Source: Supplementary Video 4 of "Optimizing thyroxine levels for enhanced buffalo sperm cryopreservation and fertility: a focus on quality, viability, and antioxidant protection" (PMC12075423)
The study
The authors dilute pooled buffalo bull semen in a Tris-egg yolk extender containing 0, 0.25, 0.5, 0.75 or 1 µg/dL thyroxine (T4), hold it at 4°C for 4 h (equilibration), freeze it in straws and thaw it. They measure sperm quality after equilibration and after thawing, and test fertility by insemination.

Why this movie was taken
It shows sperm motility in the 1 µg/dL T4 group (T1); companion videos show the control and the other doses. For motility analysis, 5 µL of semen was placed in a pre-warmed Makler chamber at 37°C and random fields were analysed with a computer-assisted (CASA) system. Single panel, transmitted light, with no fluorescent marker described. Semen was diluted to 80 million sperm/mL. The caption does not say whether this sample is equilibrated or frozen-thawed. Frame interval, duration, magnification and scale are not given. The paper does not identify the larger round or irregular objects in the field.

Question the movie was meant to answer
How do sperm move, and what share of them move, in extender with 1 µg/dL thyroxine?

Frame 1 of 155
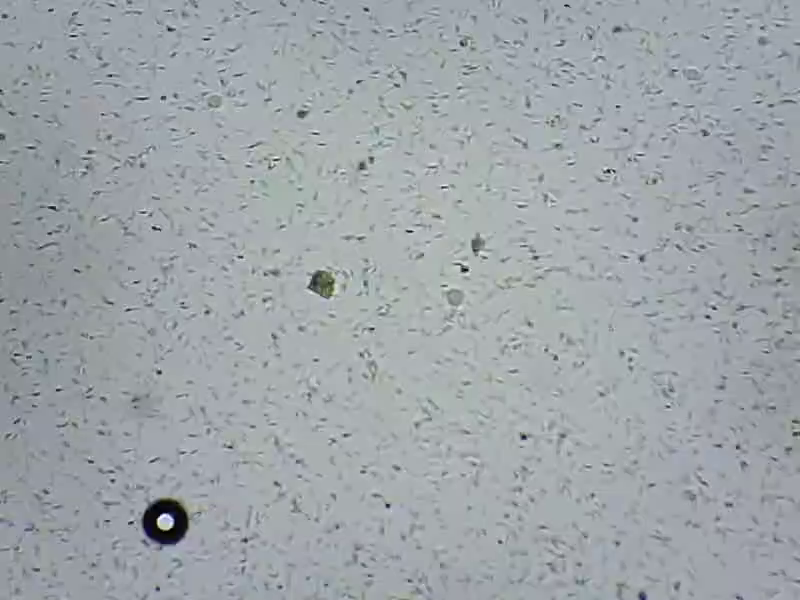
Buffalo sperm are suspended in a thin layer of Tris-egg yolk extender containing 1 µg/dL thyroxine, spread singly through the field at high density. Each cell has a flattened head carrying condensed DNA and the acrosome, a midpiece wrapped in mitochondria, and a flagellum. In mammalian sperm generally, axonemal dyneins burn ATP from glycolysis and mitochondrial respiration to slide microtubules and bend the tail, and warming to 37°C restores the beat that cold storage suppresses. Cooling and freezing can damage membranes and mitochondria; egg-yolk lipoproteins protect the membranes. Thyroxine might support energy metabolism, and this movie probes whether the sperm swim well in its presence, though it cannot show a hormone effect without the companion control.

At this moment the heads appear as short dark dashes with no large head-to-head clumps, so most cells seem free to swim. Their tilts vary, but about seven in ten lie within 30° of one shared axis. Most companion movies show nearly the same axis, so the imaging probably favours it and it need not reflect steering by the cells. Some dashes are dark and narrow and others pale, probably because flat heads are seen edge-on or face-on, or lie at different depths; tails are barely resolved. The larger bodies are probably debris, yolk material or stray cells, and the dark-rimmed sphere an air bubble. One still cannot separate swimming from immotile sperm.

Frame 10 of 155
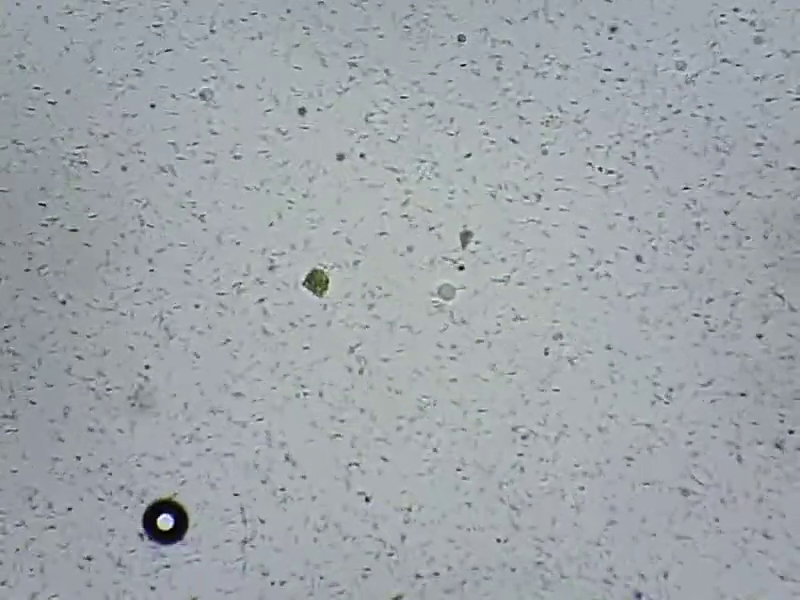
Many of the sperm are probably swimming under their own flagellar power: the arrangement of heads has been almost entirely redrawn, while larger inert bodies have moved from half a head length to about two. Those bodies show what flow does by itself. Most creep slowly the same way, at unequal rates, while the bubble stays fixed, probably pinned against the glass, so the extender is drifting rather than the stage. Drift alone would carry sperm together and largely preserve their arrangement, but neighbouring heads keep changing position relative to one another, as expected when dynein-driven beating propels each cell on its own course. The axis most heads share is tilted away from the drift, and companion movies with differently directed drift show it too, so it gives no sign of cells steering by the flow.

Two small bodies that lay nearly touching have separated, and an irregular one has changed its outline, probably by turning. Sperm collisions or stirring by beating tails could do this, as could shear between fluid layers. Single cells cannot be followed reliably here, so the motile fraction, speed and straightness remain unknown, and some cells may only be drifting.

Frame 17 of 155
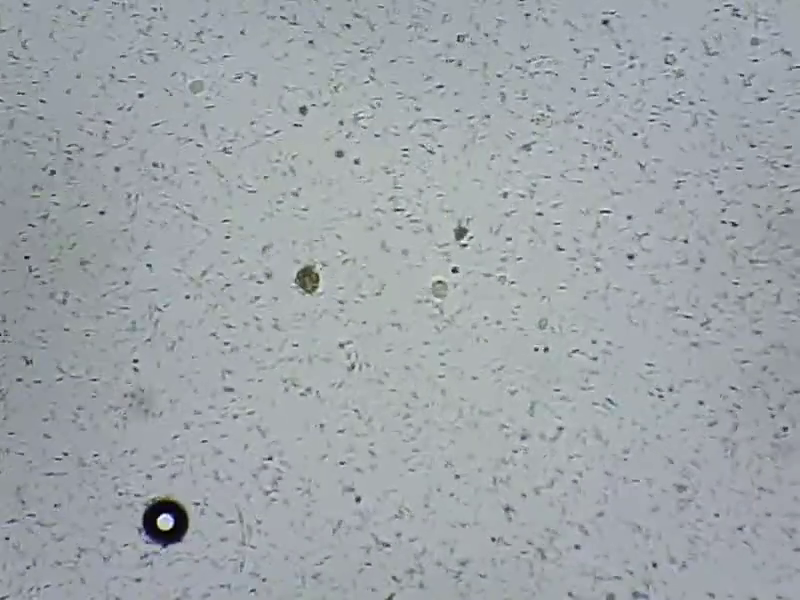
The sperm keep moving on their own courses faster than the drifting fluid, so this interval supports active swimming. Head positions are largely redrawn again, while the bigger inert bodies shift by about a head length or less, and the bubble stays put. The heads remain mostly single, with no sign of cells gathering into clumps or turning to a new alignment.

The inert bodies do not travel as one sheet. Two of the small dark ones barely move, the pale spheres creep further, and a tiny particle slips past its neighbour in a different direction. The large irregular body gradually loses its angular outline and looks rounder, probably because it is turning. Beating flagella push fluid backward and sperm bump obstacles, so a dense swimming population probably jostles these bodies, although shear between fluid layers could also turn them. Motility seems sustained so far, but the motile share and any contribution from thyroxine remain unresolved.

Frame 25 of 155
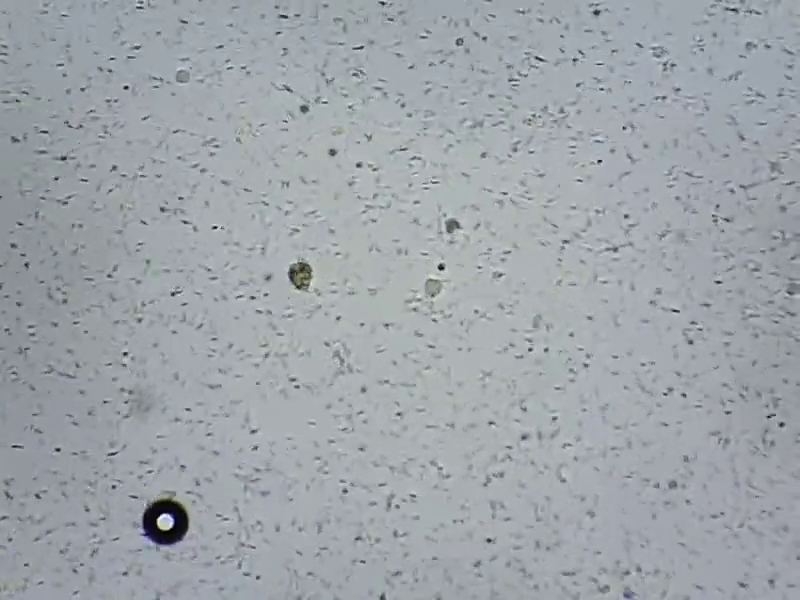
The sperm population is still swimming with no visible slowing: neighbouring heads trade places from one sampled moment to the next, while most inert bodies creep only about a head length or two. Heads remain mostly single and show no new alignment.

The fluid between them is moving unevenly. Most bodies continue in the same general direction, but two small dark ones that lay side by side pull further apart, one going with the drift and the other slightly against it. A single uniform current could not do this; local flows from beating tails or sperm collisions probably contribute, though drag near the glass could also hold some bodies back. The large granular body changes outline as it creeps, probably turning.

One small, pale, irregular patch keeps together and travels with the drift. It may be debris or a few tangled, non-progressive sperm, but tails are too poorly resolved to tell. The motile share remains unmeasured.

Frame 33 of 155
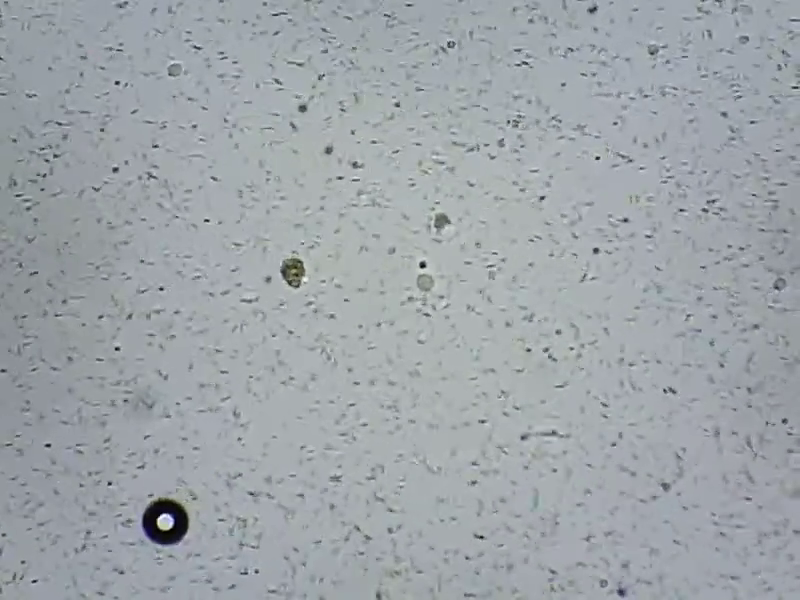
The sperm keep swimming: head positions are again largely redrawn while the inert bodies creep steadily the same way, and the heads stay mostly single. Nothing suggests the cells are running short of ATP or clumping, though this interval is too short to test endurance.

The drifting bodies now explain the uneven flow better. A small dark one travels about twice as far as the pale sphere beside it and passes over its edge without visibly deflecting it. It moves smoothly in one direction, and another speck near the granular body hardly moves. Different depths in a thin chamber, with slower fluid near the glass, would produce this, so I gave too much weight to stirring by flagella earlier; its contribution is not demonstrated here.

Beyond the central bodies, a slender rod, longer than an ordinary head, comes to lie beside a dark particle that stays fixed, and then holds its place against the drift. It persists through a refresh of the video, so it is a real object. It could be an immotile sperm in slow fluid at the glass, with head and midpiece in line, or a debris fibre. The motile share stays open.

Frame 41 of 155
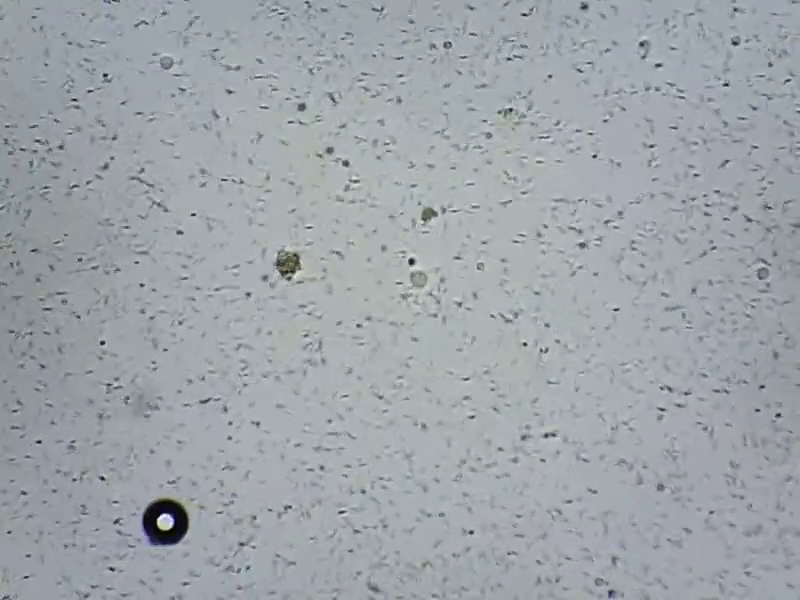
The sperm are still swimming at what looks like an unchanged pace. Heads are redrawn between moments while drifting bodies creep about a head length or two, so flagellar beating, not flow, still explains most of the rearrangement.

The contrast between bodies again points to drag near the glass as well as depth. Two small dark ones hardly move while a third, carried by the drift, closes in on one of them. The still pair is probably in slow fluid beside the glass; one of them travelled about two head lengths earlier, so it is not permanently stuck. The granular body goes with the flow and changes outline, consistent with further turning.

The slender rod beside the fixed particle keeps its place against the drift while its outline varies. It could be a sperm tethered to the glass and beating without progressing, an immotile one crossed by swimmers, or a debris fibre. This hints that some cells may be motile but not progressive, a distinction CASA makes, but gives no proportion.

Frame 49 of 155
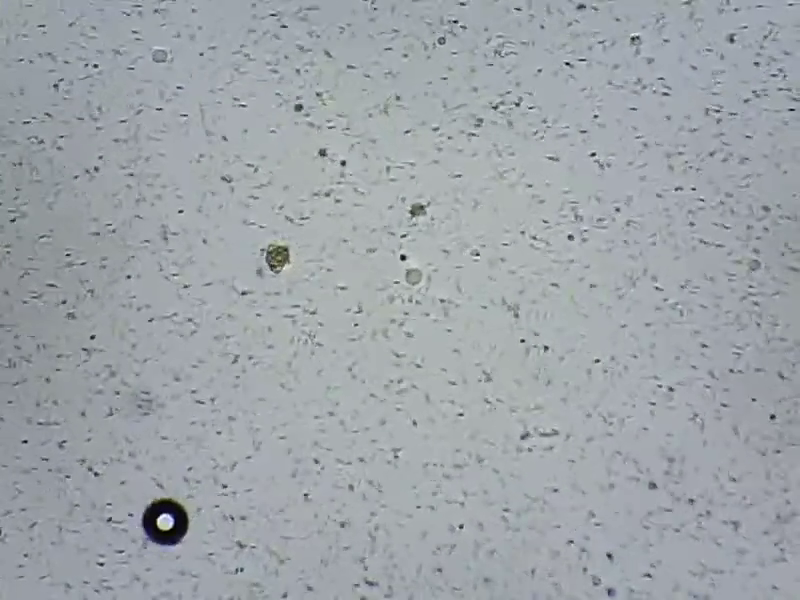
The sperm are still swimming without obvious slowing: their heads are rearranged from moment to moment while the inert bodies creep about a head length or less, so dynein-driven beating still accounts for most of the movement.

The small dark bodies that had been closing in on each other now ease slightly apart, so they did not stick together. One moves nearly a head length, roughly with the drift, while its neighbour hardly shifts. Sperm passing between them could push it, although I cannot see a collision, and local flow would do the same. The pale irregular patch that travelled with the drift loosens into a row of head-sized dashes but keeps moving with the fluid. It may be a loose aggregate of debris and sperm that is turning, with swimmers crossing it.

The slender rod beside the fixed particle stays in place and reappears after the video refreshes, so a compression trace cannot explain it. Whether it is a tethered sperm, an immotile one or a fibre is still unclear, so non-progressive motility remains unproven.

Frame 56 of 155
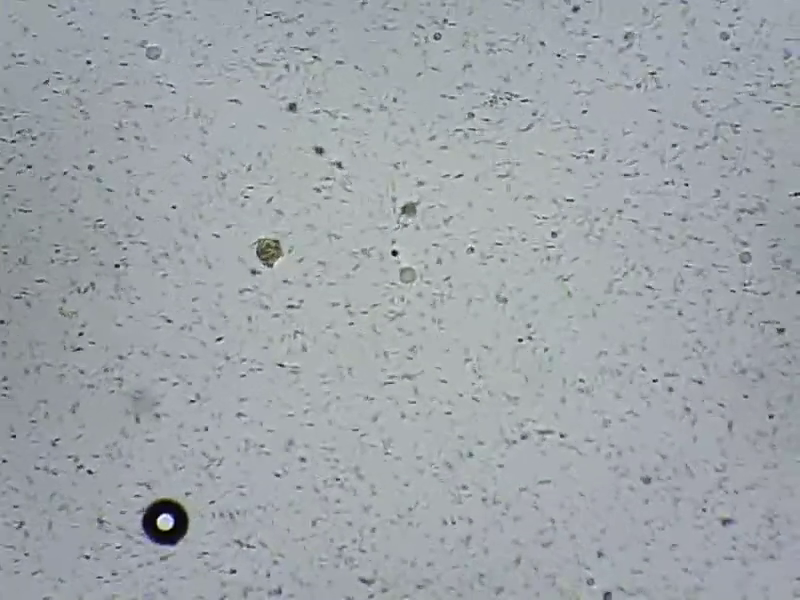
The sperm population keeps swimming without visible slowing: heads are again widely redrawn, while the granular body, pale spheres and other inert bodies creep the same way by less than their own widths or about a head length. The beating tails therefore still carry cells faster than the fluid does.

The small, spiky body near the centre now shows a thin strand that lasts over several moments and drifts with it. This could be the tail of a sperm stuck to its surface, a trailing debris fibre or a compression trace; no attached head is clear. The granular body again looks rounder, consistent with turning.

The pale patch that loosened earlier persists as a compact speckled group carried by the drift, so the sperm or particles in it were not dispersing. It is probably an aggregate changing orientation or focus, perhaps including trapped sperm. The wider population stays unclumped.

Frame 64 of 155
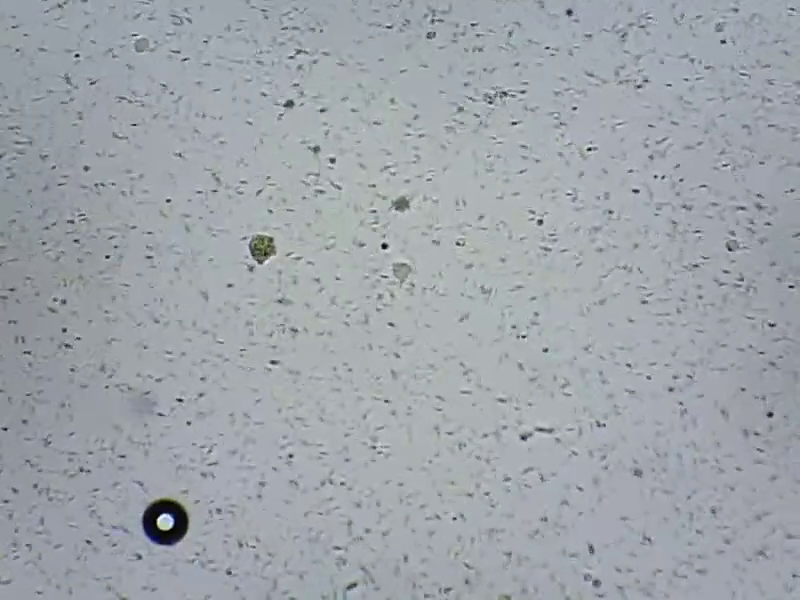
Sperm continue to swim without visible slowing: their heads are widely redrawn between moments while the granular body and pale spheres creep only a fraction of their width to about one width with the fluid. Dynein-driven beating probably still supplies most of the cell movement, and there is no widespread clumping.

The strand on the spiky central body persists and then vanishes in the very frame in which the video refreshes, while the body drifts on. It was therefore probably a compression trace, and a stuck sperm tail is no longer needed to explain it.

The slender rod beyond the central bodies persists through the same refresh, which confirms that it is real, and it has shifted only a little beside the fixed dark particle. It may be an immotile sperm or a fibre in slow fluid near the glass. The pale speckled group keeps moving with the drift at about the pace of the granular body, so it is still carried freely rather than attached.

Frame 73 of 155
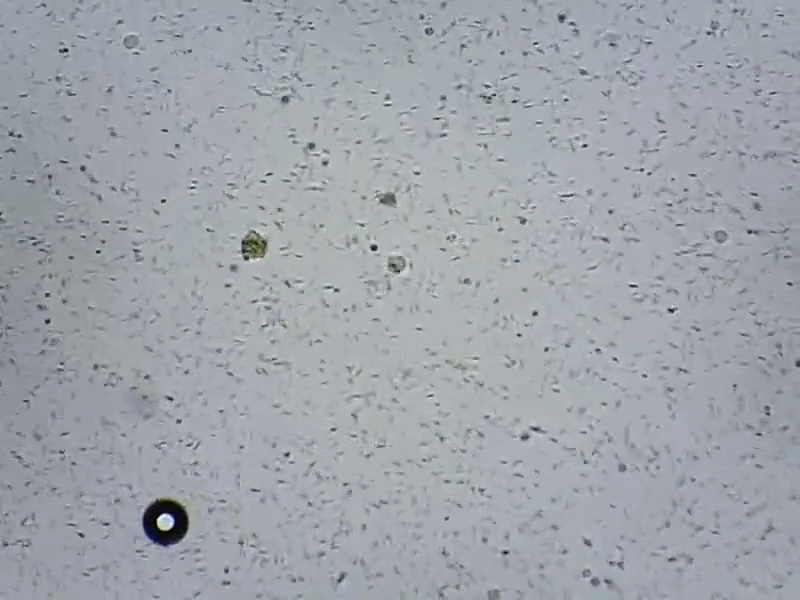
The sperm keep swimming with no visible slowing. Their heads are again redrawn and still mostly single, while the inert bodies creep about a body width or less in a common direction, so the axonemes are probably still being supplied with ATP.

The pale speckled group thins to a small dark spot with a few head-sized dashes around it. This weakens my reading of it as a compact aggregate: it may be a particle with sperm passing or briefly held around it, although no single cell can be followed leaving. The slender rod beyond the central bodies begins to slip past the fixed dark particle in the direction of the drift, keeping its shape. It is being carried, which fits an immotile sperm or fibre in slow fluid better than a tethered, beating cell.

The pale central body now carries dark marks at its margin, one of them about the size of a sperm head. They are more likely a sperm lying over or under the body than inclusions, though compression blurs the body just beforehand.

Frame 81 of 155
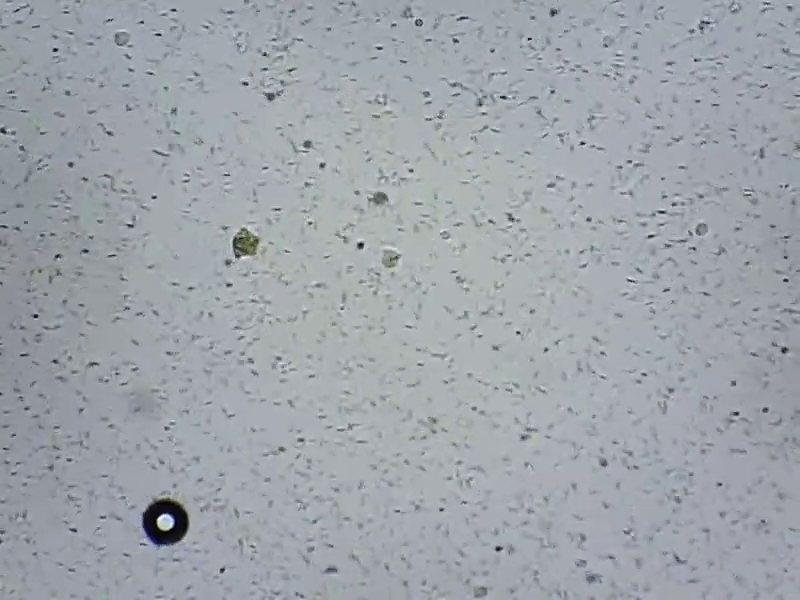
The sperm are still swimming without obvious slowing. Many heads have moved relative to their neighbours and stay mostly single, while the large inert bodies creep less than their own width with the drift. Beating flagella therefore remain the best explanation for most of the rearrangement.

The granular body, which had looked rounder, becomes five-sided again and keeps that outline over several moments, and the once spiky body near the centre becomes rounder. These opposite changes fit irregular bodies turning in sheared fluid, perhaps nudged by sperm, better than any cell shape response. The small dark body beside the pale one again travels further, about half as far again, and widens the gap between them, supporting unequal local flow. The dark mark on the pale body hardly moves while the body drifts beneath or above it, so the mark ends up at the opposite edge. It is probably a sperm head held at the glass or in slow fluid, not part of the body.

Beyond the central bodies, the slender rod keeps creeping past the fixed particle with the drift, and a shorter dash lies behind it. Passive transport of an immotile sperm or a fibre still fits best. The motile share remains unmeasured.

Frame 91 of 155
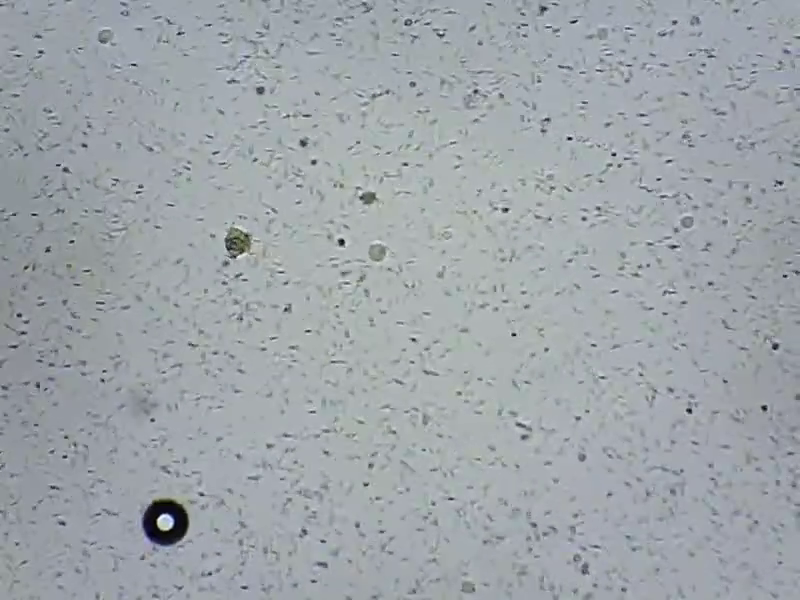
The sperm are still swimming with no visible slowing: head positions are largely redrawn, with no general clumping, while inert bodies creep from a fraction of their width to roughly a width or so. Axonemal beating therefore still seems to outpace the drift, which implies that ATP supply is holding up over this short span.

The pale central body loses the dark mark at its edge early on and then stays a smooth, round disc. This fits the body drifting clear of a sperm head that lay against it, and a yolk globule or a rounded stray cell without obvious inclusions. The small dark body beside it again moves further with the drift, consistent with faster fluid at its position. The slender rod beyond them creeps on past the fixed particle at a slower pace, still without any swimming of its own.

A dash lies beside another small dark particle for several moments and is gone by the end. It could be a sperm briefly held there, but no departing cell can be followed, so neither sticking nor the motile share is established.

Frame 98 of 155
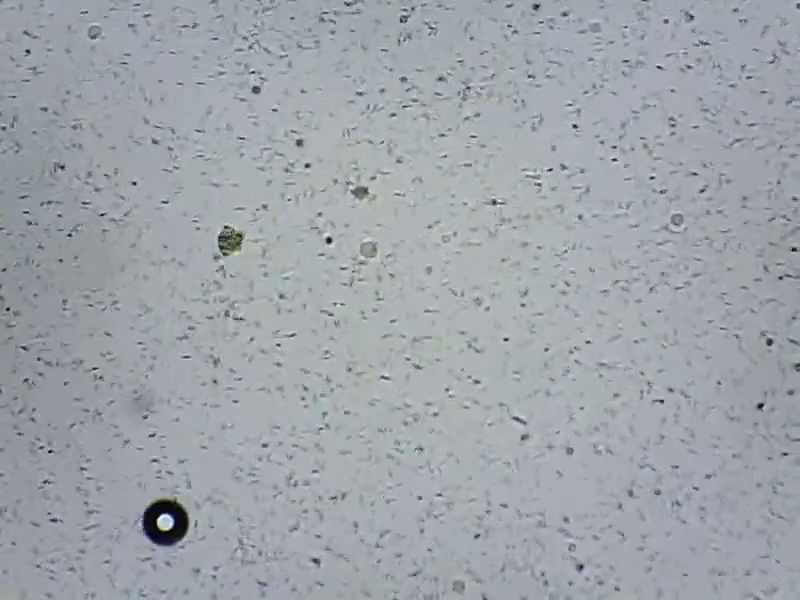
The sperm are still swimming without visible slowing. Heads are largely redrawn between moments and stay mostly single, while the inert bodies creep together by less than a width up to about a width or two. Flagellar beating therefore still accounts for most of the rearrangement.

A few possible non-swimmers now stand out. The slender rod beside the fixed dark particle, about one and a half to two head lengths long, keeps nearly the same tilt throughout and shifts less than a head length with the drift, while the dashes around it change. It could be an immotile sperm carried by the fluid, although a debris fibre would look similar. A small speckled group just beyond the granular body also persists and creeps along with it, which fits a small aggregate, perhaps including immotile sperm, better than cells swimming together. Neither gives a motile share.

The small dark body again outpaces the pale disc, and the central body looks spiky once more, consistent with uneven flow turning an irregular particle.

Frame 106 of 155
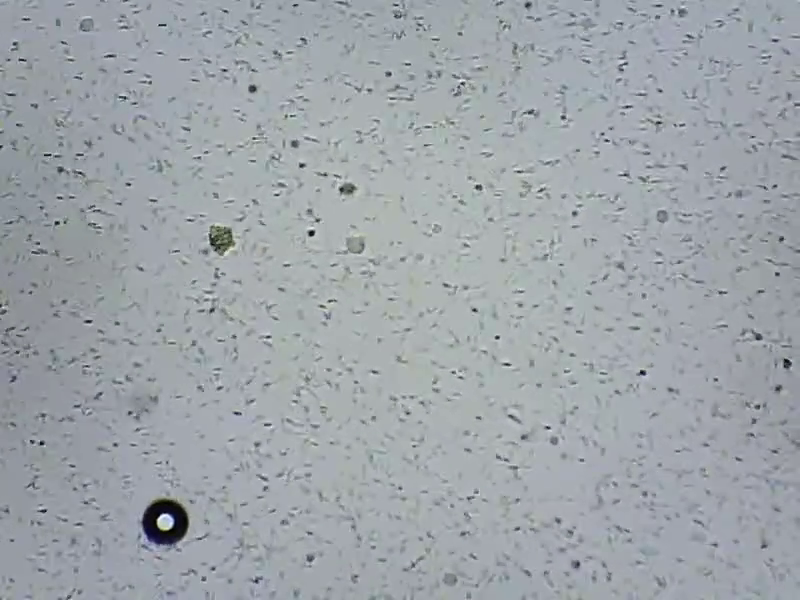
The sperm are still swimming without visible slowing: heads are again redrawn between moments and mostly single, while the inert bodies creep by less than a width to about two widths with the drift. Flagellar beating therefore still best explains most of the rearrangement, and nothing suggests failing ATP supply.

The slender rod I took for a possible immotile sperm keeps its tilt and creeps a little further with the drift, and it is still there after the video refreshes. It shows no propulsion of its own over the whole interval, which strengthens the reading of an immotile sperm, although a fibre would behave the same way. A thin strand beside the granular body fades by the end. It could be the tail of a sperm briefly held there, but no head is clear, and it may have been a compression trace.

The speckled group beyond that body persists and travels with the drift, fitting a loose aggregate, perhaps including immotile sperm. The motile share remains unmeasured.

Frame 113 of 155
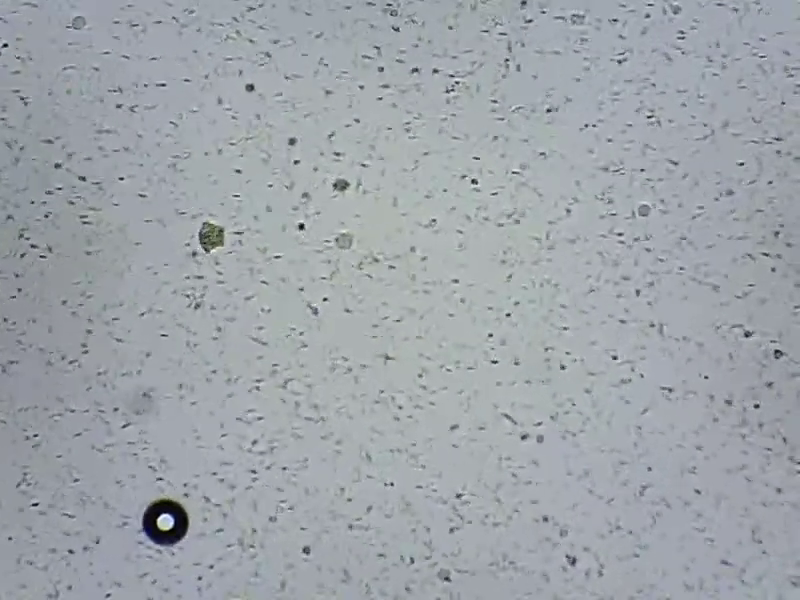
The sperm are still swimming without visible slowing. Heads are largely redrawn between moments and mostly single, while inert bodies move by anything from a fraction of their width to a few widths with the drift. Dynein-driven beating therefore remains the best explanation for most of the rearrangement.

The fluid still carries particles unevenly: beyond the central bodies, a pale globule moves toward the small dark particle that hardly shifts, roughly halving the gap, as expected if the particle is stuck to the glass or in slow fluid beside it.

The speckled group near the granular body goes from a loose column to a compact patch and drifts about half as far again as that body, so they are not physically joined, as their earlier shared creep might have suggested. It keeps together as it drifts, which fits a loose aggregate, perhaps including immotile sperm; the lost upper part may have been swimmers passing through. A small speck at the granular body's edge does travel with it and may be attached. The motile share remains unmeasured.

